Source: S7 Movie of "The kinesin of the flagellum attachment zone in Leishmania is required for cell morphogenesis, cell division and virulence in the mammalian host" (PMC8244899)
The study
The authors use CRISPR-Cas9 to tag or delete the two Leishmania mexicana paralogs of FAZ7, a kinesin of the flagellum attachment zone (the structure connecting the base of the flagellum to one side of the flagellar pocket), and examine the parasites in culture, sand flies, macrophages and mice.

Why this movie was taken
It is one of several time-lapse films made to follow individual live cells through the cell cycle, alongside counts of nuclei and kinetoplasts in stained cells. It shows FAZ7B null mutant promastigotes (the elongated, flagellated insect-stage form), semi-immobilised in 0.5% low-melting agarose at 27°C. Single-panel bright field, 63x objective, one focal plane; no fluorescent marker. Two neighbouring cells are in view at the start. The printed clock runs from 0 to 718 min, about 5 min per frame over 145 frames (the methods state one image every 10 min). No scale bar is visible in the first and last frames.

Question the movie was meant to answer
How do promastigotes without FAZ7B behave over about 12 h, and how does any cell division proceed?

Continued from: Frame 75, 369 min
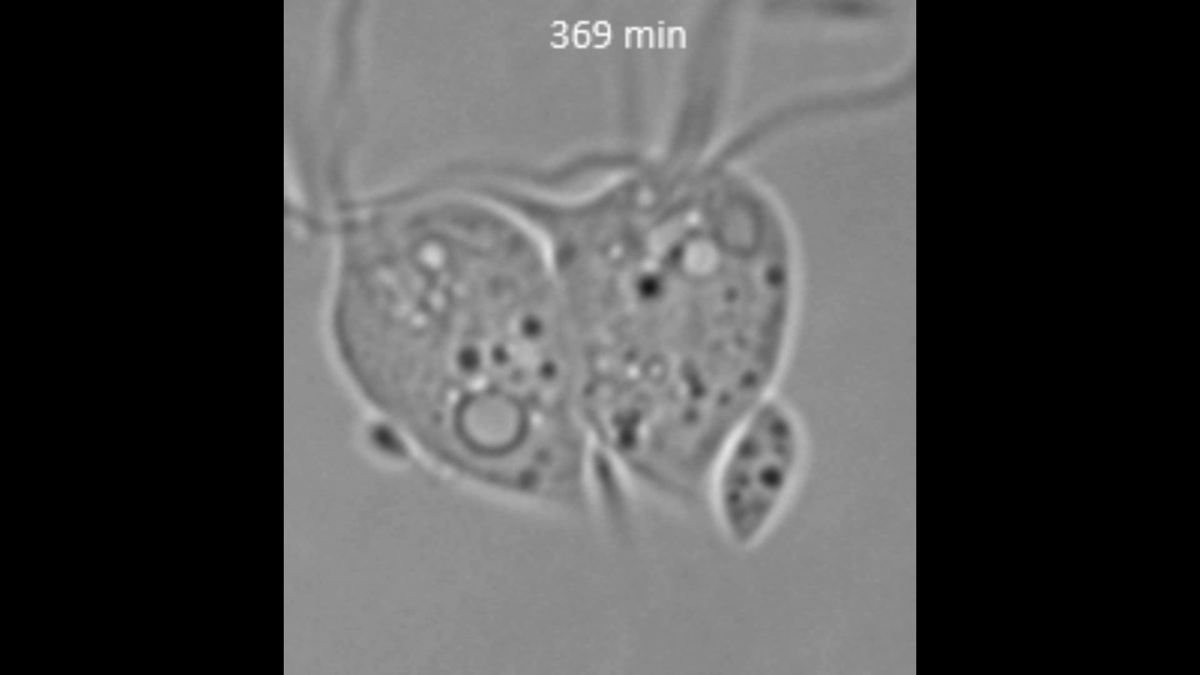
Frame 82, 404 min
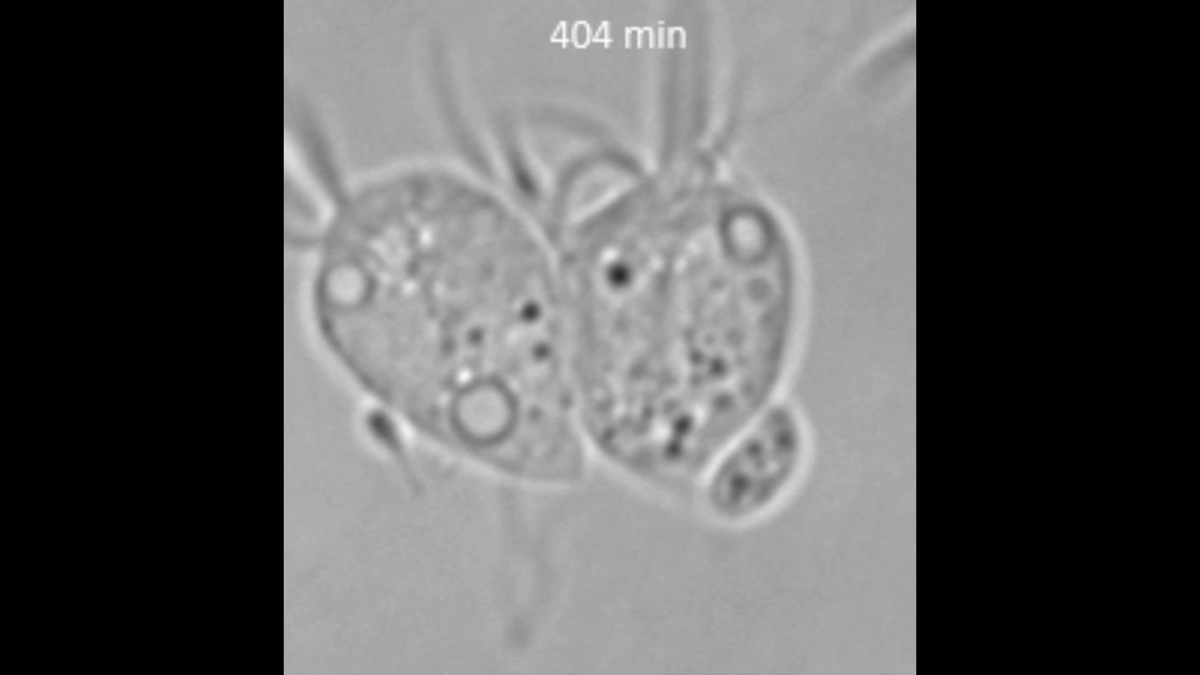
Both mutants remain undivided but alive, so the division block persists without cell collapse. Neither body opens a furrow, while their flagella keep changing shape. The neighbour still bears several strands at its broad anterior end, one repeatedly arched over its shoulder, and a broad, poorly focused shaft stands between them, either flagella lying together or a thin process above the focal plane. A wavy strand also appears below the pair at 379 and 394 min and faintly afterward; it is probably a flagellum running under the bodies, which makes exact counts per cell unsafe. A faint longitudinal line in the neighbour from 394 min could be a cortical fold, but an earlier line vanished, so I would not call it cleavage.

The first cell's posterior vacuole stays nearly constant in size, supporting a storage or digestive compartment. The neighbour's oval compartment near its flagella stays and becomes a sharper ring from 379-389 min, so it too is long-lived, perhaps a dilated pocket. In the first cell a round compartment becomes prominent near the flagellar end from 399 min, compatible with a filling contractile vacuole.

The granule-filled body shortens from spindle to oval against the neighbour's posterior, through cortical rounding or rolling. The smaller dark body on the first cell's margin shows a fine tail from 384 min.

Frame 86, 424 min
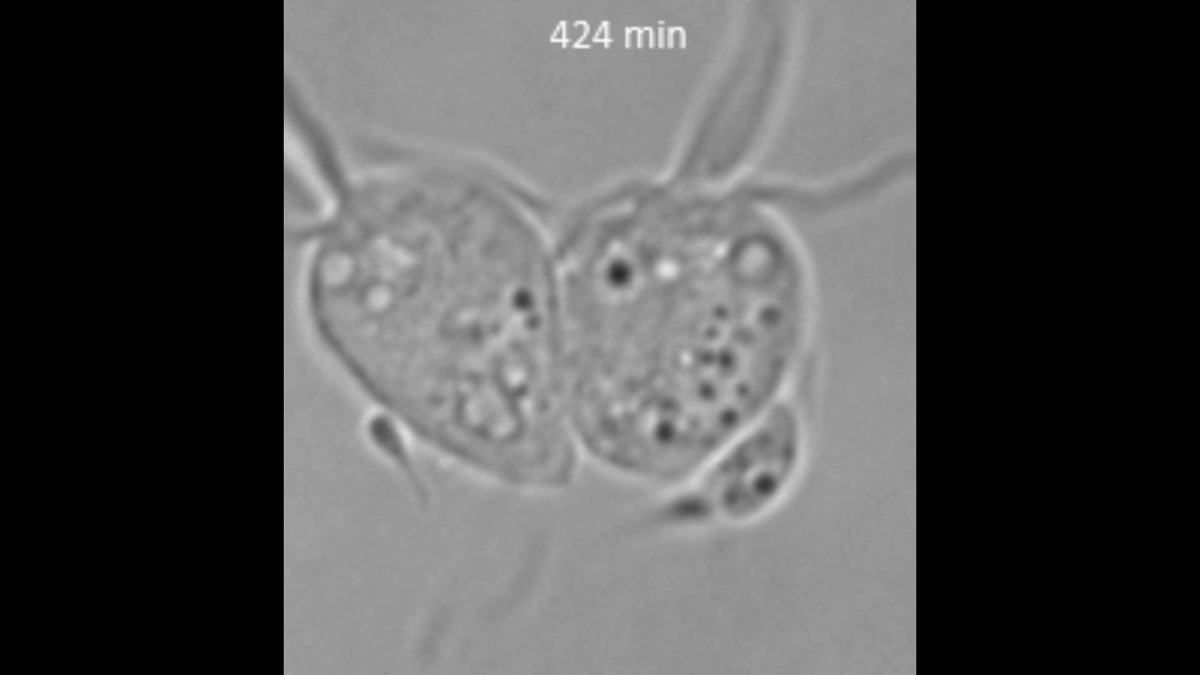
The neighbour now bears a thin, tapered process at its flagellar end: the broad shaft seen among its flagella resolves by 419-424 min into two sides enclosing cytoplasm, with separate flagella leaving beside its base. It is too wide for one flagellum, so it may be a slender daughter lobe or posterior end, coming into focus or being drawn out. Neither original body opens a furrow, and the neighbour's longitudinal line fades, favouring a fold.

The first cell's storage or digestive compartment is suddenly remodelled. It stays round until 419 min, then by 424 min is an irregular, folded outline with a smaller bright vesicle beside it. It has probably lost volume or tension, or is dividing or fusing with other vesicles; a tilt or focus shift is possible, since one frame shows it.

The neighbour's ringed compartment near the flagella lasts the whole interval with only modest size change, which fits a dilated pocket or long-lived vacuole better than a rapidly cycling contractile vacuole. Its smaller granules shuffle while one large anterior granule, perhaps a lipid droplet, holds its place.

The dark tapered body beside the granule-filled one drops out of view at 404-409 min and is back from 414 min. Together with the tailed dark body on the first cell's margin, it looks like a lasting fragment rather than a new outgrowth.

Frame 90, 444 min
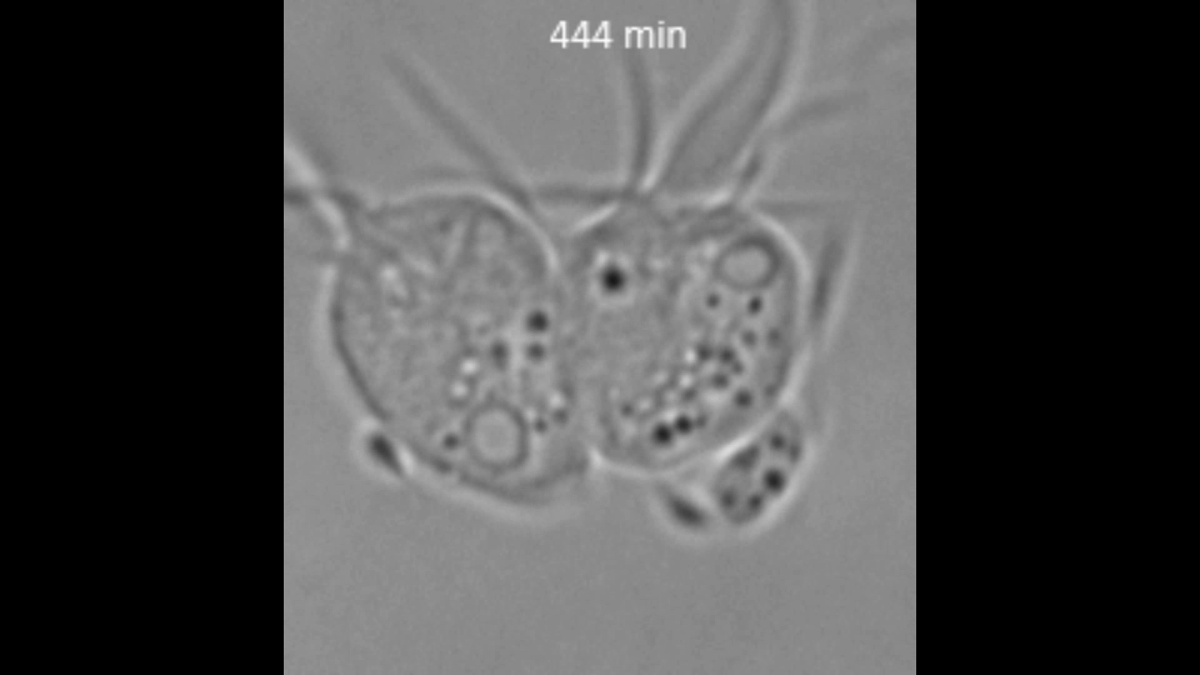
Both original bodies remain unfurrowed, while the neighbour's tapered process widens and its cytoplasm becomes clear by 439-444 min. Flagella leave at both corners of its base, at 434 and 444 min, so its free tip is more likely the posterior of a lobe than a flagellar end. The neighbour therefore bears at least two flagella as well as this process, though strands from the first cell prevent a count.

The first cell's posterior vacuole recovers its shape: folded at 424 min, it is round by 429 min and stays so. My suggestion of lasting volume loss or division is therefore weakened; brief deformation, fusion with the adjoining vesicle, or tilt fits better. The neighbour's ringed compartment enlarges modestly and becomes oval by 444 min, with no emptying seen, again favouring a long-lived vacuole or dilated pocket. The first cell's anterior round compartments are gone by 444 min, through discharge or loss of focus.

The dark tapered body beside the granule-filled one and the tailed body on the first cell's margin stay close to where they have been for an hour or more. Flagellar segments crossing focus would come and go, so small cytoplasmic fragments fit better. The first cell's posterior corner has rounded, while the contact boundary blurs, probably through overlap rather than fusion.

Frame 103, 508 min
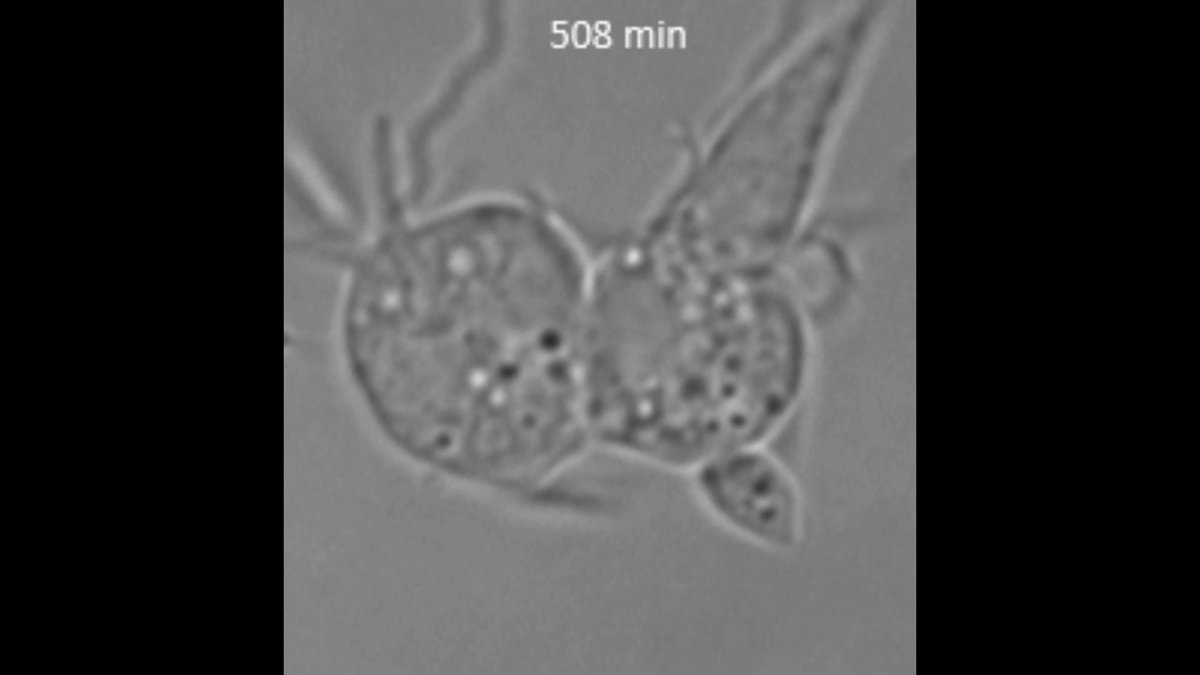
The neighbour is reorganising its shape: the tapered, cytoplasm-filled process at its flagellar end broadens, as if a daughter were being drawn out of the rounded mass or turning into focus. At 449-454 min a boundary crosses its base, so it may already be partly set off from that mass; it has a clear granular interior by 479 min and is broad-based by 508 min, while the round body beneath shrinks modestly. Cytoplasm is probably being redistributed as a new microtubule corset lengthens the lobe. Continuity at its base and a nucleus inside are unproven.

The neighbour's ringed compartment is smaller at 454 min and out of view from 459 min. Loss within five minutes after hours of persistence is compatible with discharge of a vacuole or pocket, or with a focal change. The granule-filled body becomes pointed by 494-498 min, behaving more like a shaped, membrane-bound body with its own cortex than inert debris. The small tailed body on the first cell's margin is gone from 449 min.

The first cell stays round and unfurrowed. Its posterior vacuole is indistinct at 469-479 min, paired with a smaller vesicle at 484 min and round again at 489-498 min, then fades. These swings suggest vesicle fusion, remodelling or tilt.

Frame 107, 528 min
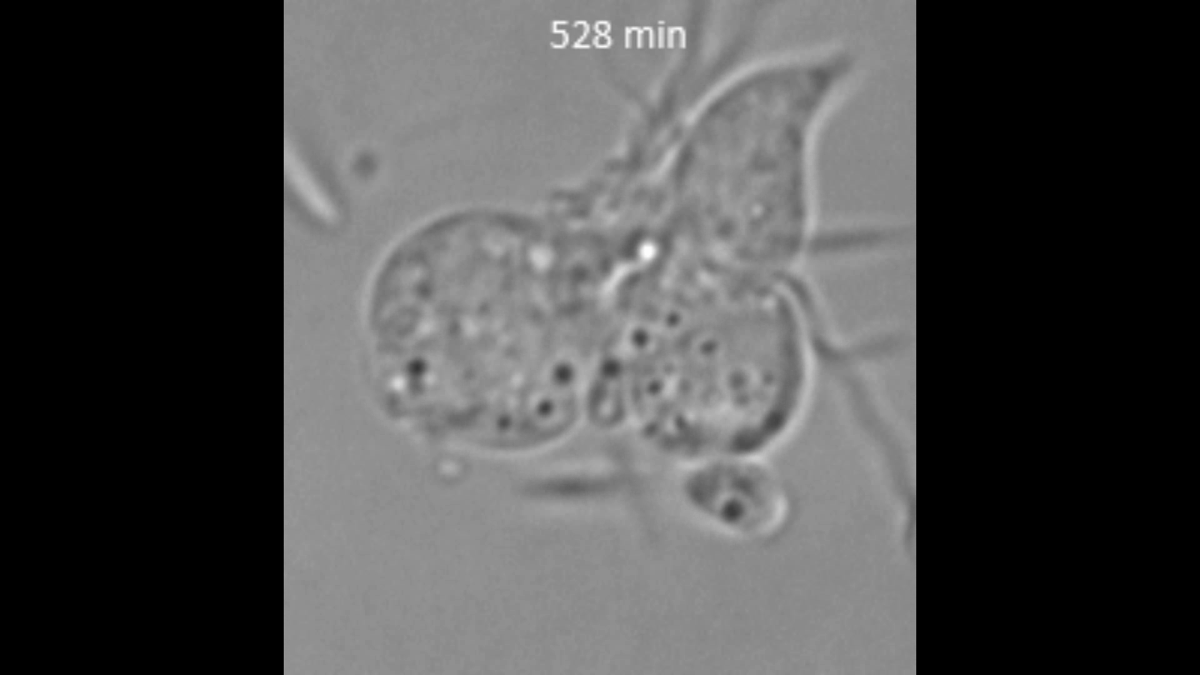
Both mutants are still joined into multi-lobed masses, and their lobes are now reshaping rather than separating. The neighbour's tapered lobe narrows at its base by 513 min, where a notch sets it off from the rounded mass, then shortens and becomes blunter with a hooked tip by 528 min. Flagella leave near this notch, so the pointed tip could be a daughter's posterior rather than its flagellar end; continuity at the base remains unproven.

The first cell turns by 513 min, bringing its flagella beside the neighbour. An oblique line at 518 min meets a stepped notch in its margin at 523 min, then both fade. My "round and unfurrowed" reading was probably too simple: turning may have exposed a partial cleavage plane, though a cortical fold could look the same.

A small granule-bearing lobe becomes visible between the cells from 523 min, perhaps a posterior tip or a cytoplasmic fragment. The separate granule-filled body rounds up again at 528 min, or tilts.

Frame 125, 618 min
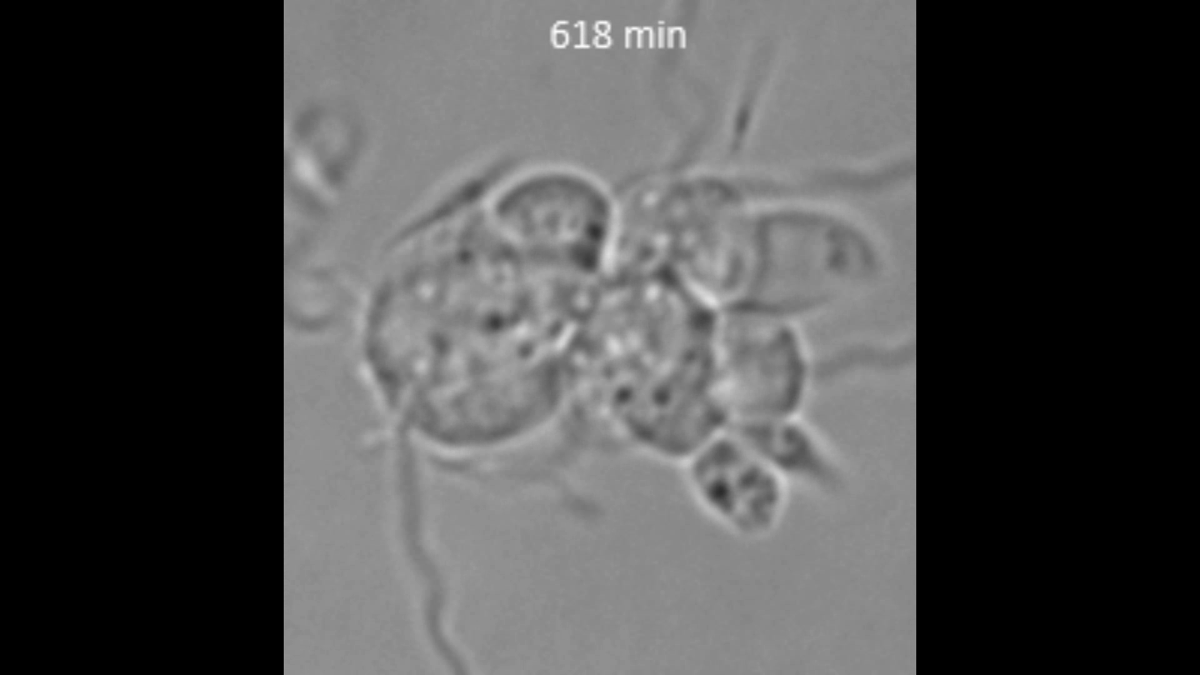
Both mutants have become more lobed, as if several cleavage planes are forming without releasing daughters. The neighbour's rounded mass shows a cleft beside a granule-bearing tongue at 543-548 min, obscured by 558 min. Its tapered lobe broadens and rounds by 563 min, so the elongation I read as a daughter being drawn out was not sustained.

A second tapered process then appears where the two cells meet. It is a thin spike at 558 min, widens through 588 min with a nearly clear interior, and swings to the neighbour's outer side between 593 and 603 min. It could be another daughter's posterior being shaped by its microtubule corset, or an existing lobe rotating into view. Over the same minutes the neighbour's broad mass resolves into several lobes that persist at 618 min, and the first cell gains a dome-shaped lobe at its margin, by furrowing or by an overlapping lobe turning into view.

Granules crowd some lobes while this process and the lobe below it look nearly clear, suggesting unequal organelle partitioning; nuclear content is unknown. Flagella now emerge around much of the cluster, consistent with continued flagellum production while separation fails, though nearby cells may contribute some.

A second small pointed body lies beside the granule-filled one from about 583 min, perhaps another fragment or a protruding posterior tip.

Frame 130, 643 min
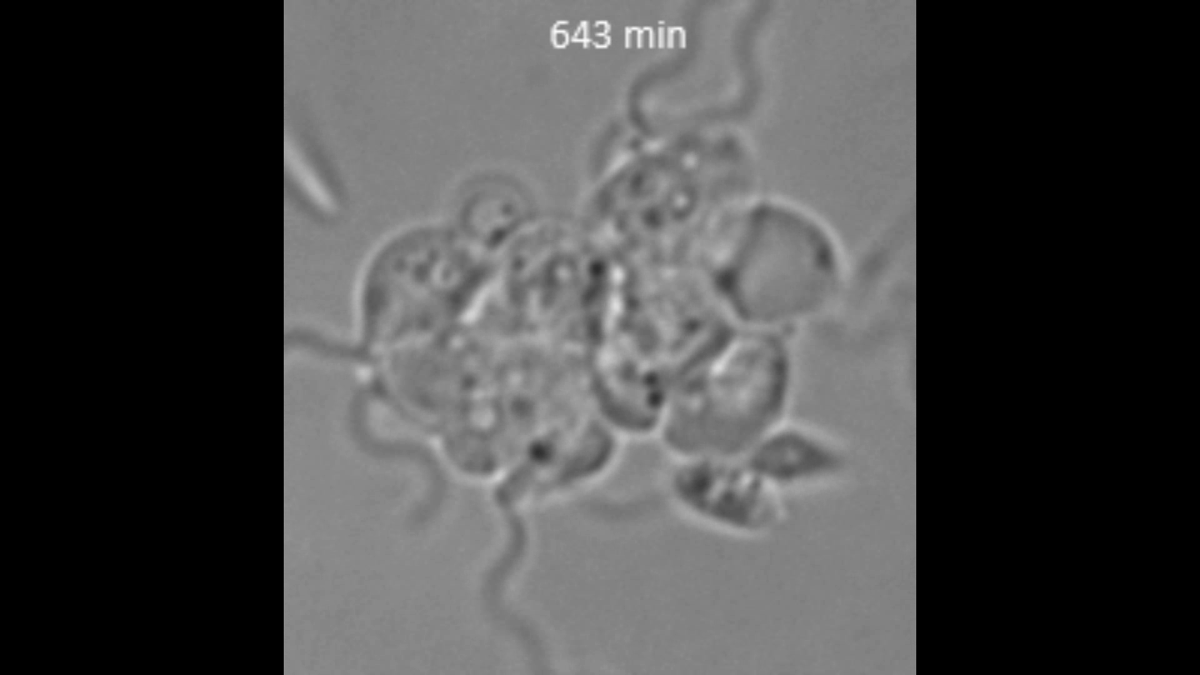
The multi-lobed mutants keep cleaving and reshaping, yet no daughter is visibly released. In the first cell, the dome-shaped lobe spreads along the margin from 628 min, and by 638 min a deep cleft undercuts it. That favours real furrowing over a lobe merely turning into view, though the mass also shifts. By 643 min several smaller lobes bulge from this cell, with flagella leaving at the junctions between some of them. This would fit successive rounds of flagellum assembly and furrowing without final separation.

The neighbour's upper granular lobe extends outward, with two flagella at its end by 643 min. Its tapered clear lobe becomes domed, probably as the microtubule corset loses its elongated form. The lower clear lobe enlarges and shows internal structure at 643 min, so its earlier emptiness was partly focal and weakens my unequal-partitioning reading. The second pointed body now has a complete spindle outline, favouring a fragment or small cell over a posterior tip.

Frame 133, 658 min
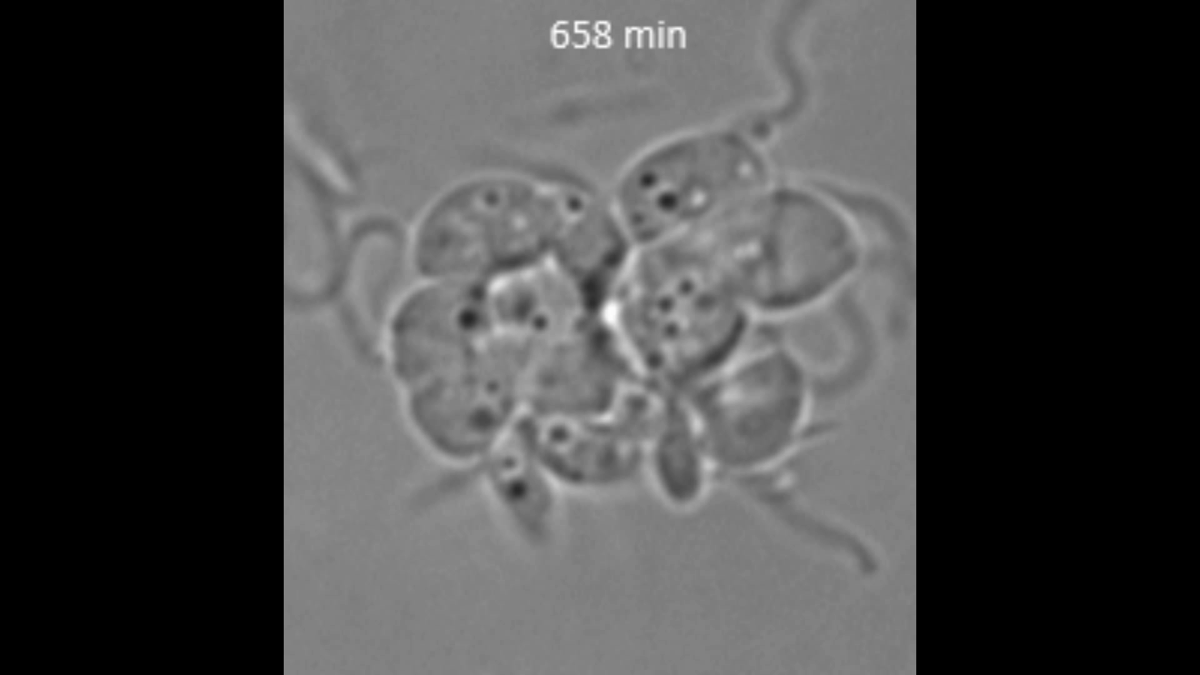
The mutants continue to subdivide into lobes without releasing a daughter, consistent with repeated furrowing but failed abscission. In the first cell, the upper lobe becomes set off by a deep cleft by 653 min. The margin below it is still smooth then, but by 658 min it is indented between two lobes, with a polygonal, granule-bearing profile enclosed among them. Some of these boundaries may be overlapping lobes coming into focus. A tapered process holding a dark granule emerges at this cell's lower edge at 648 min and lengthens by 658 min, perhaps a daughter's posterior end being shaped by its microtubule corset.

The neighbour's granule-bearing tongue is lost from view by 653 min, leaving a rounded central lobe with several dark granules, perhaps lipid droplets or acidocalcisomes. The two small bodies, if the same ones, shift along the cluster to lie between the cells, favouring separate or loosely tethered fragments. Flagella keep changing shape around the lobes, so the cluster remains motile.

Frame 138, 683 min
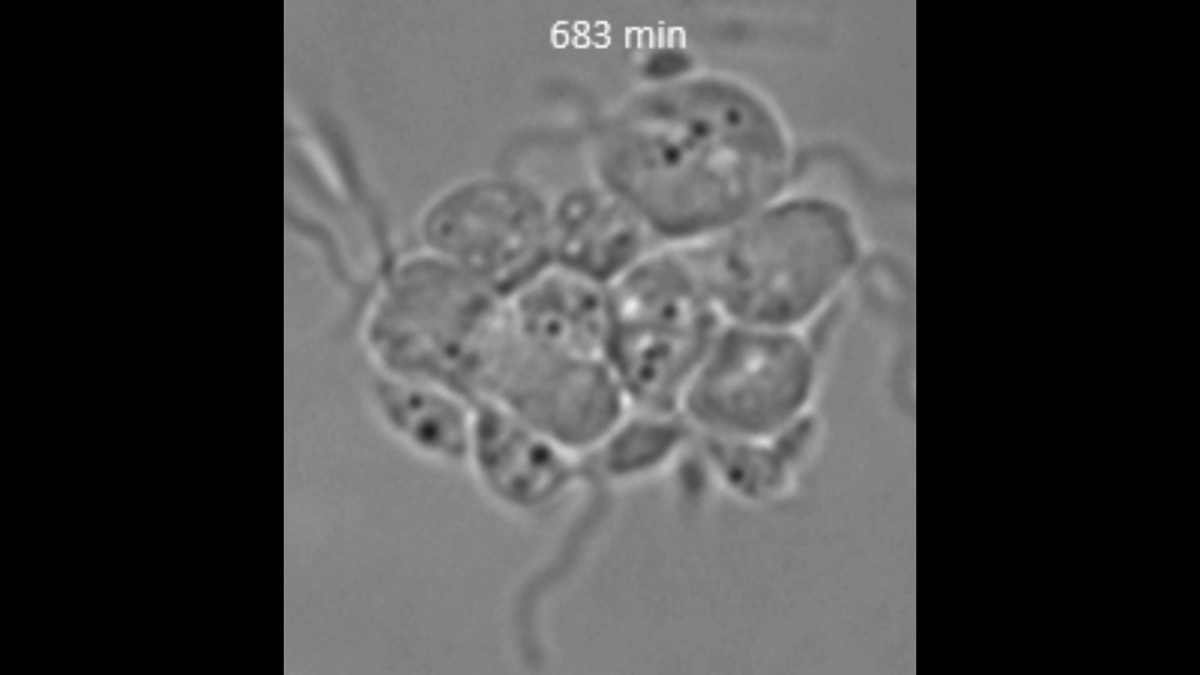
The mutant cluster keeps subdividing at its edges, but no daughter clearly leaves. The first cell's upper lobe acquires an internal boundary by 663 min and becomes two separate-looking profiles from 668 min onward, which favours real cleavage or an already divided daughter coming into view. Its left flank does the opposite: the indentation between two lobes fades by 673 min, so I may have overcalled that furrow.

The neighbour's upper granular lobe stays an elongated oval until 678 min, then is a much larger, rounder body pushed outward at 683 min, with flagella on opposite sides. Five minutes is too short for growth; cortical rounding, swelling or turning of its broad face is likelier, and attachment at its base is unresolved.

The dark gap between the two original cells closes by 673 min as lobes press together. The tapered process I read as a posterior end is now an oval, granule-bearing profile, weakening that reading. A small dark body appears beside the upper lobe from 673 min, perhaps another fragment.

